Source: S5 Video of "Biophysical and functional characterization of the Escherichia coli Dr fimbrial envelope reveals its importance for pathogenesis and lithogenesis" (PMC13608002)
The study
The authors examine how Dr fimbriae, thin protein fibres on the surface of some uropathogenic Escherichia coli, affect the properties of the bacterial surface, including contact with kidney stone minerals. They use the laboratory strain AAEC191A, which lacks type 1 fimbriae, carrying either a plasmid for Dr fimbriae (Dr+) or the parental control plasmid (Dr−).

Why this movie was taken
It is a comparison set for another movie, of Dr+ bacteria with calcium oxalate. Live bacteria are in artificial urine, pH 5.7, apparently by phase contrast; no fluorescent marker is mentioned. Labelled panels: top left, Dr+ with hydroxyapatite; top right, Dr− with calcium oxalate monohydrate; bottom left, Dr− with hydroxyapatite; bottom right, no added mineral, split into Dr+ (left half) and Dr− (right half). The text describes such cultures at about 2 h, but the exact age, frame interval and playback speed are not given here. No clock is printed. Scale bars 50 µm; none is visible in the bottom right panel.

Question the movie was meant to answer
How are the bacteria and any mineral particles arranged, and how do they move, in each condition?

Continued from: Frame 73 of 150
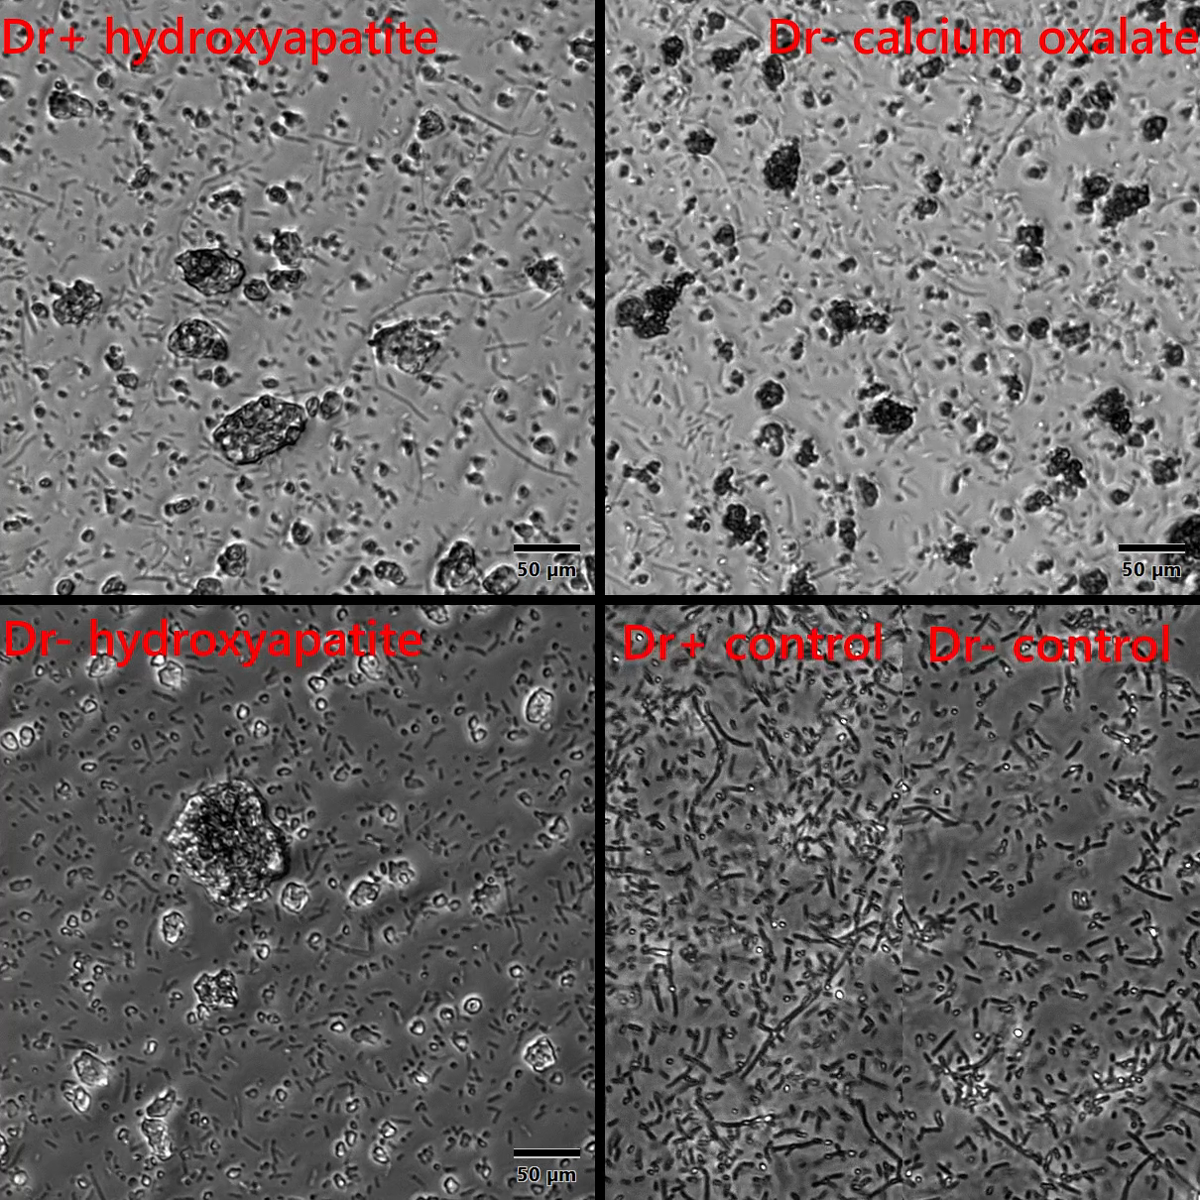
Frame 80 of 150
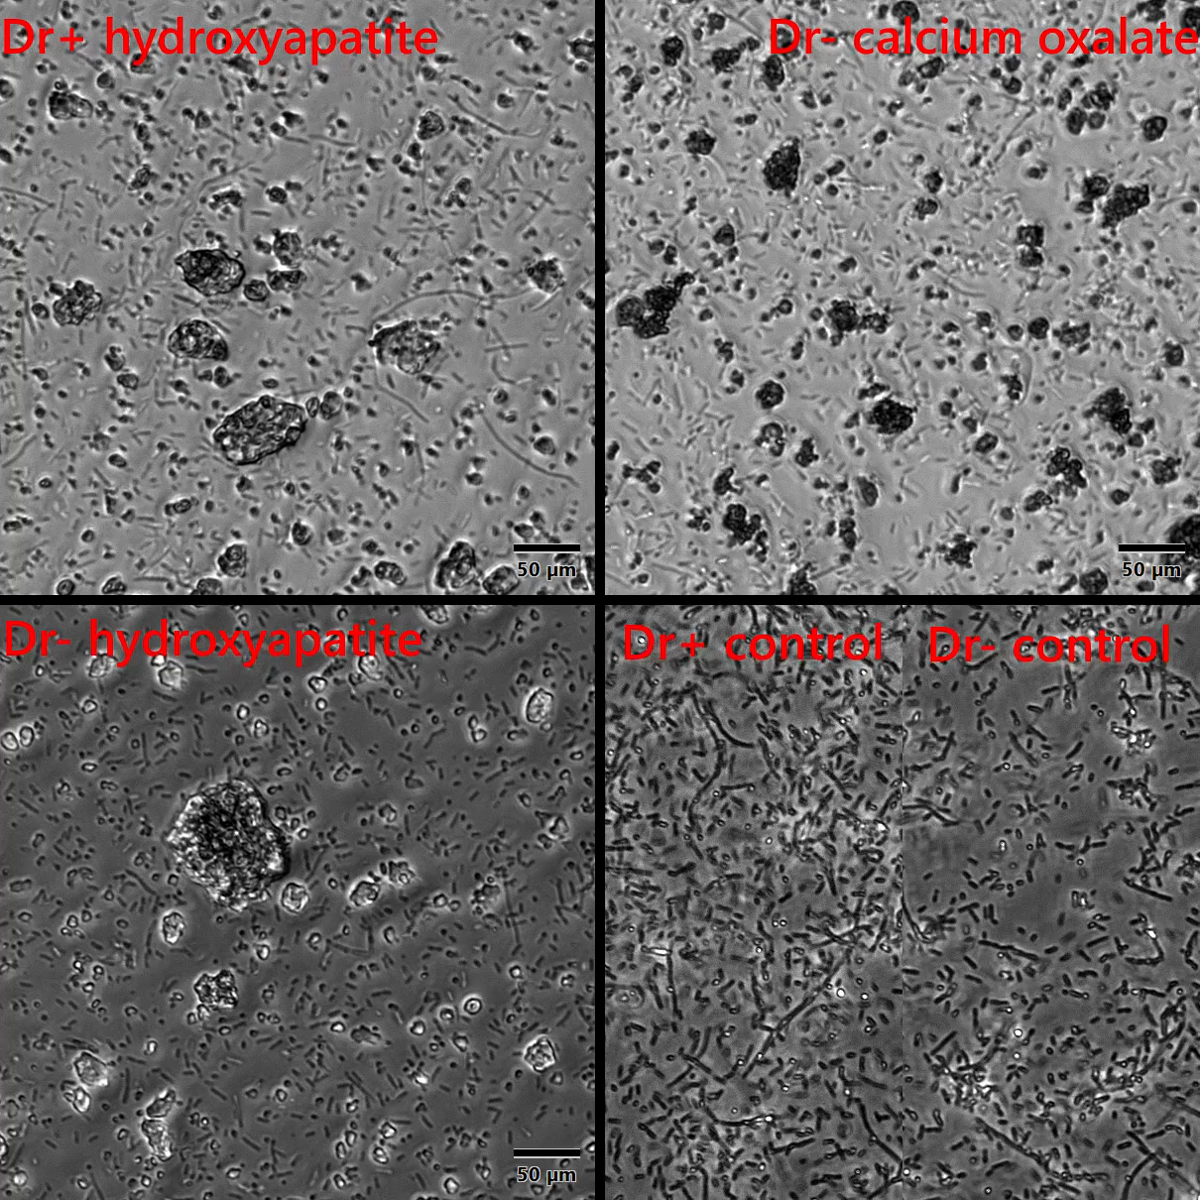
Without mineral, the Dr+ patch near the Dr− half keeps its site and density while the rods in it turn and exchange neighbours, so it behaves as a loose, crowded spot rather than a mass that is tightening or breaking up. The side arm at the Y-shaped site keeps its curve and slides very slightly relative to the main thread, while the upper part of the diagonal thread becomes harder to trace among the rods, probably from tilt or overlap.

The Dr− cells shift by small, even steps throughout, with no abrupt change like those in the Dr+ recording. Their upper group brightens toward the end as its rods turn into focus, and the compact knot and lower cluster stay together.

The long curved threads near Dr+ hydroxyapatite keep their general course, and neither mineral visibly gathers bacteria.

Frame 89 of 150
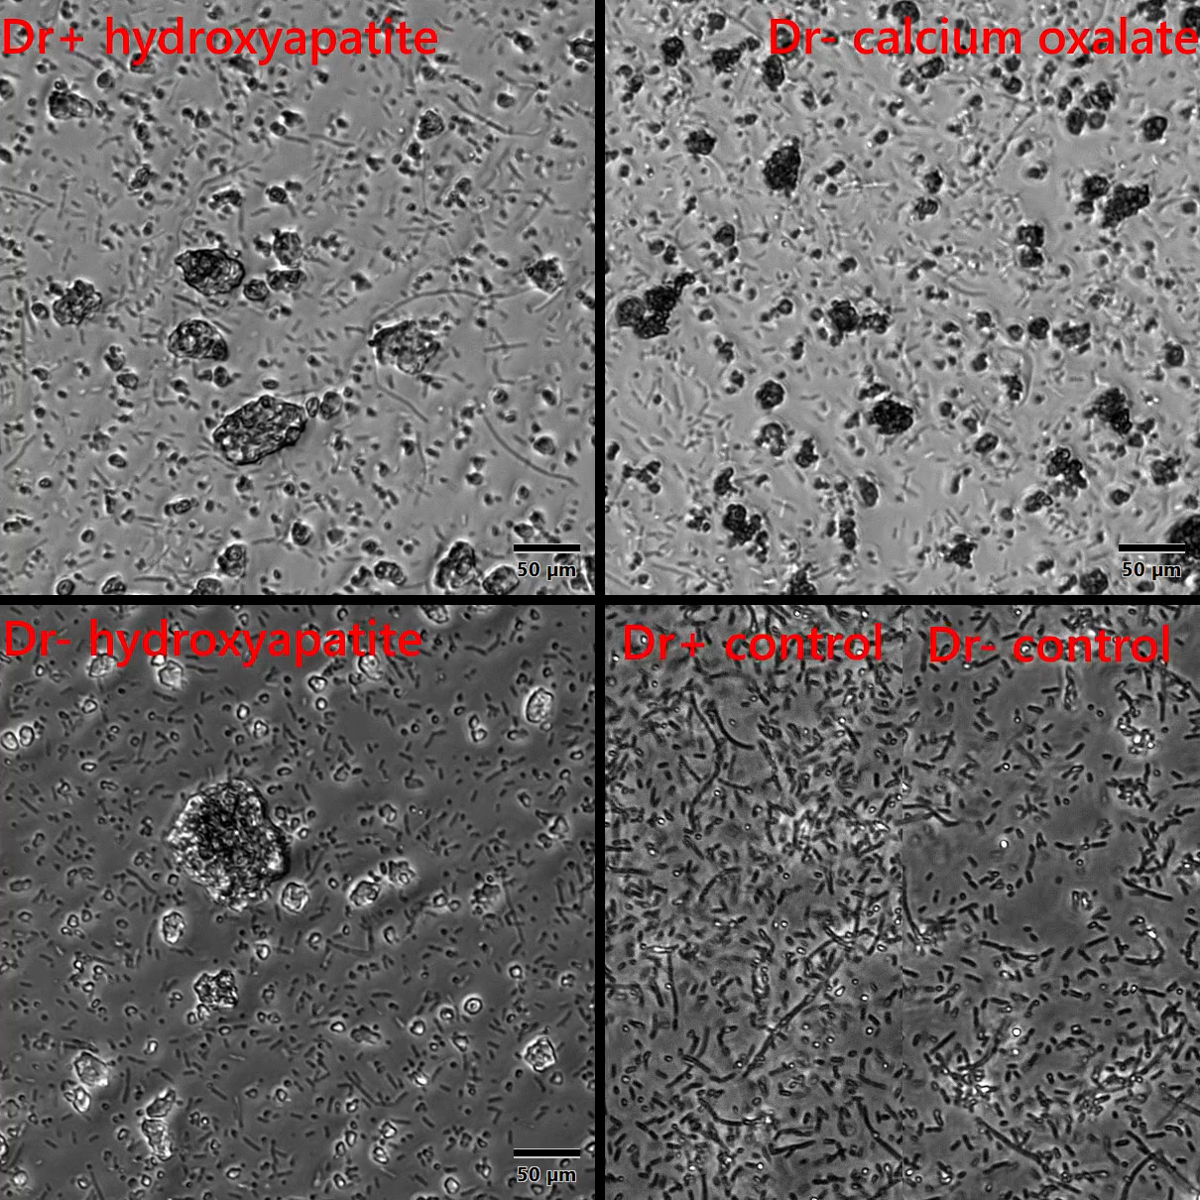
The mineral-free Dr+ cells keep exchanging places around the same slow, elongated bodies. The upper part of the long diagonal thread, hard to trace before, can be followed again as a nearly continuous line by the middle of this interval and stays clear. Its loss and return along the same line fit rods passing over it or a slight tilt through focus, and argue against breakage or detachment. At the Y-shaped site the curved side arm eases away from the main thread at its upper end, so that both its ends can be seen. It is therefore a separate cell lying alongside, not a branch.

In the Dr− control, rods shift and turn around the open area between the groups, while the compact knot and lower cluster stay in place. The long, curved cell near the boundary with the Dr+ half shows more of its length, as its upper part swings slowly inward while its lower end stays at a small cluster. A filament held or hindered at one end and free at the other would pivot like this, without needing Dr fimbriae.

Neither mineral visibly gains bacteria.

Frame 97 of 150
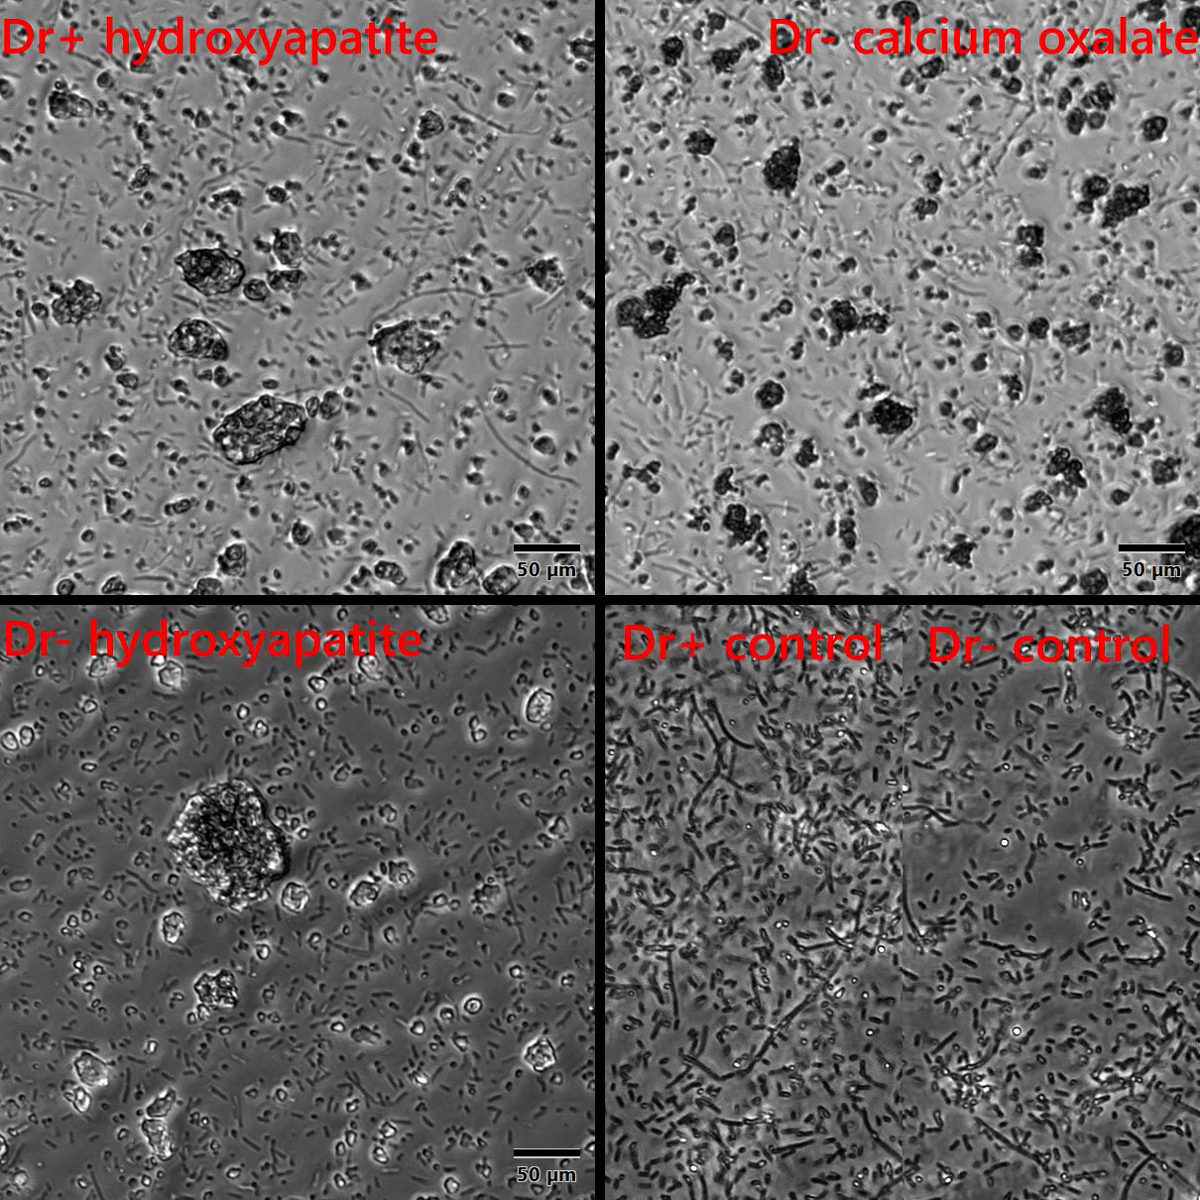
The mineral-free Dr+ cells change mostly where neighbours come up against their elongated members, without forming a lasting network. At the Y-shaped site a separate rod that already lay beside the main thread now abuts it, making a clear fork lower down by the middle of the interval that persists to the end. Touching or overlapping neighbours explain this; branching growth is very unlikely so quickly. The lower end of the long diagonal thread now looks continuous with a cell beside it, forming a hook. End-to-end contact or a bend in one long cell are both possible, while the rest of the thread keeps its line.

In the Dr− control, the upper group becomes less distinct again, while the lower cluster and the short-rod knot stay in place. That fits loose clusters moving through focus, as before. Neither strain visibly builds up on hydroxyapatite, nor do Dr− cells on calcium oxalate.

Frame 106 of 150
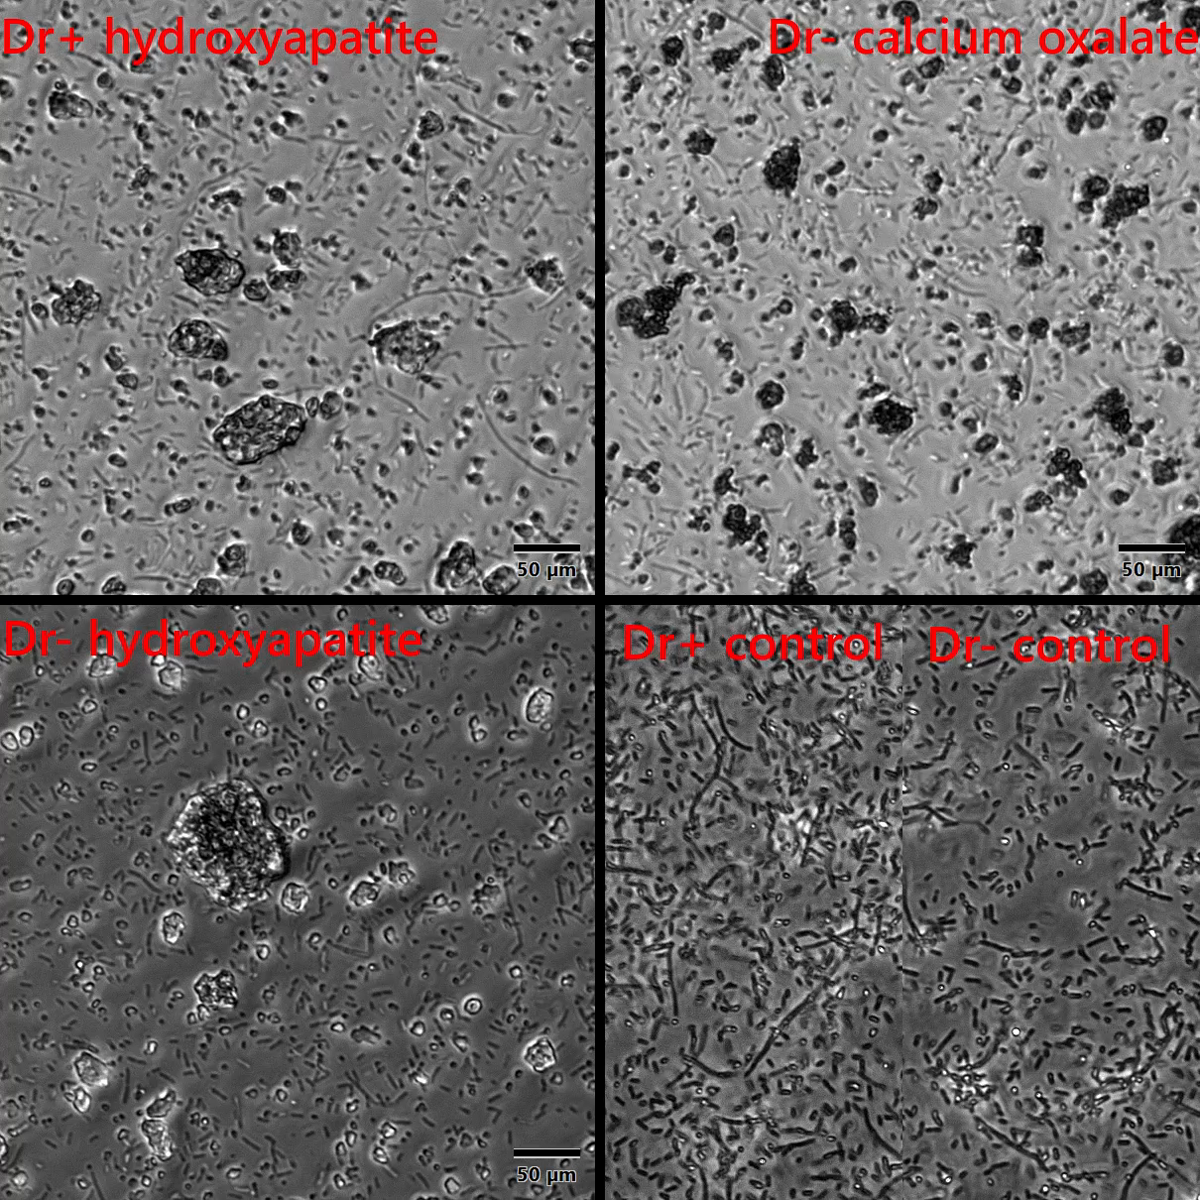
Without mineral, the Dr+ patch near the Dr− half becomes brighter and more tightly textured about midway through this interval and remains so at the end. Some cells there are probably overlapping more or sitting higher above the focal plane; a real, modest tightening is possible. Neither reading shows binding by Dr fimbriae, as the Dr− control keeps its lower cluster and compact knot.

At the Y-shaped site, the lower fork persists, with the neighbouring rod still against the main thread, and the curved side arm lies beside the upper part. The contact has outlasted many changes among the short rods around it, so the rod may be lightly held or simply hemmed in. The long diagonal thread keeps its line, with its hooked lower end still traceable though the join is less certain.

Bacteria do not visibly accumulate on either mineral.

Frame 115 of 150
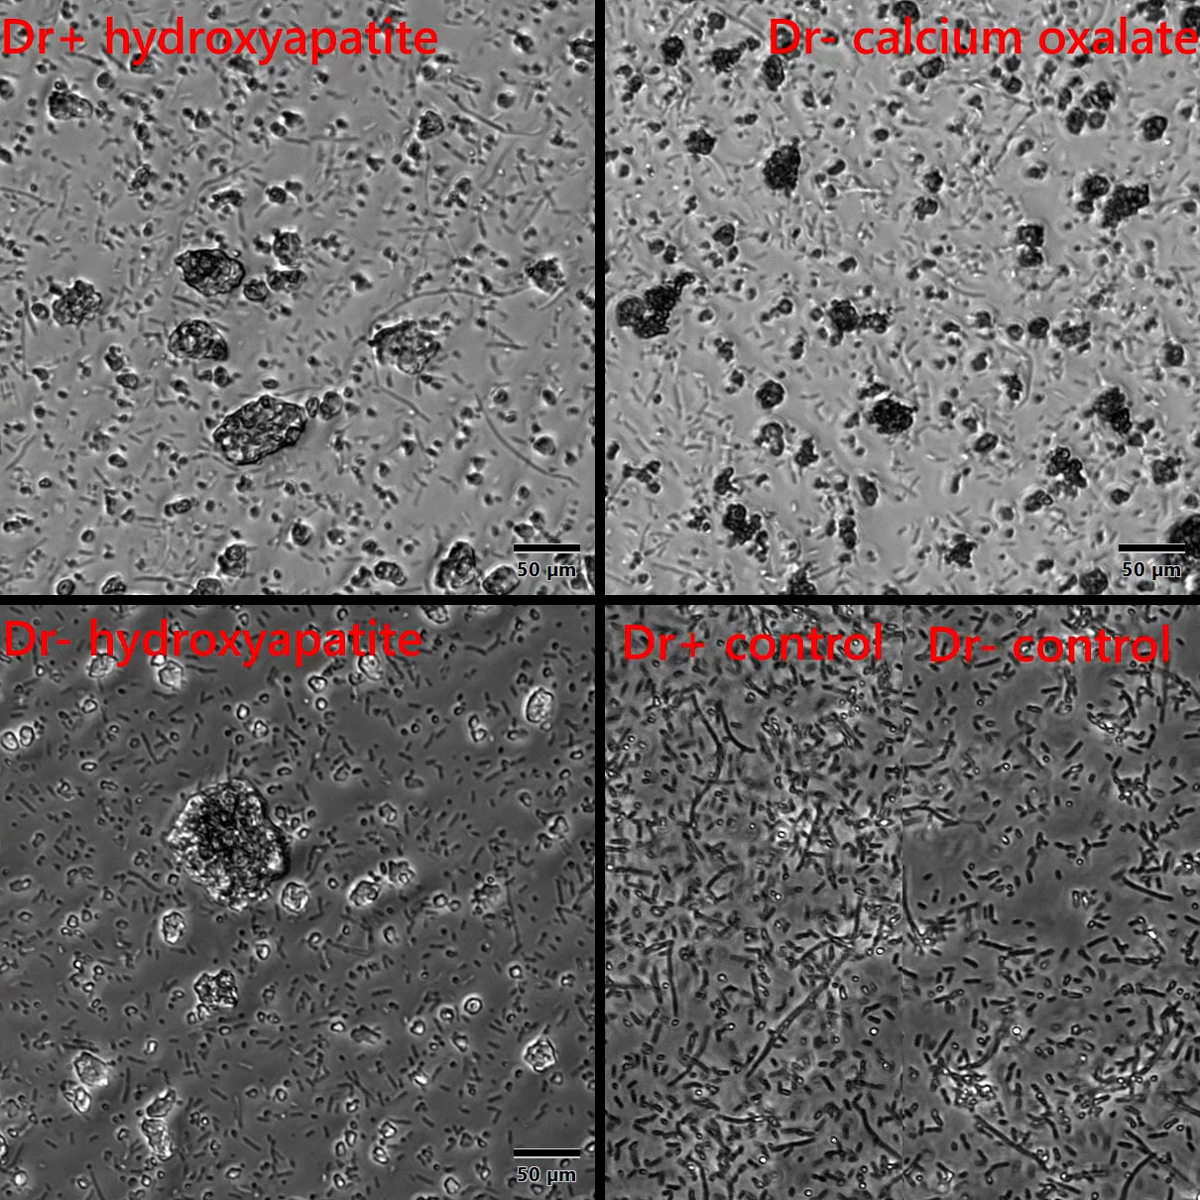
Without mineral, the Dr+ cells lose two of the contacts I had been following. The hook at the lower end of the long diagonal thread is no longer traceable by the end, and the thread now stops cleanly while its main body keeps the same line. That favours a neighbouring cell touching or overlapping its tip over one long bent cell, although the curved part could have tilted out of focus. At the Y-shaped site the rod that made the lower fork turns aside and the fork is gone by the end, while the main thread and its curved companion remain. Contacts between Dr+ cells in the fluid are therefore reversible here.

The Dr+ short-rod patch remains but is a little less bright at the end, consistent with weak association and movement through focus. In the Dr− control, the lower cluster and compact knot stay in place, and a curved cell beside the lower cluster becomes clearer, probably by moving into focus. Hydroxyapatite with either strain, and calcium oxalate with Dr− cells, still show no bacterial build-up.

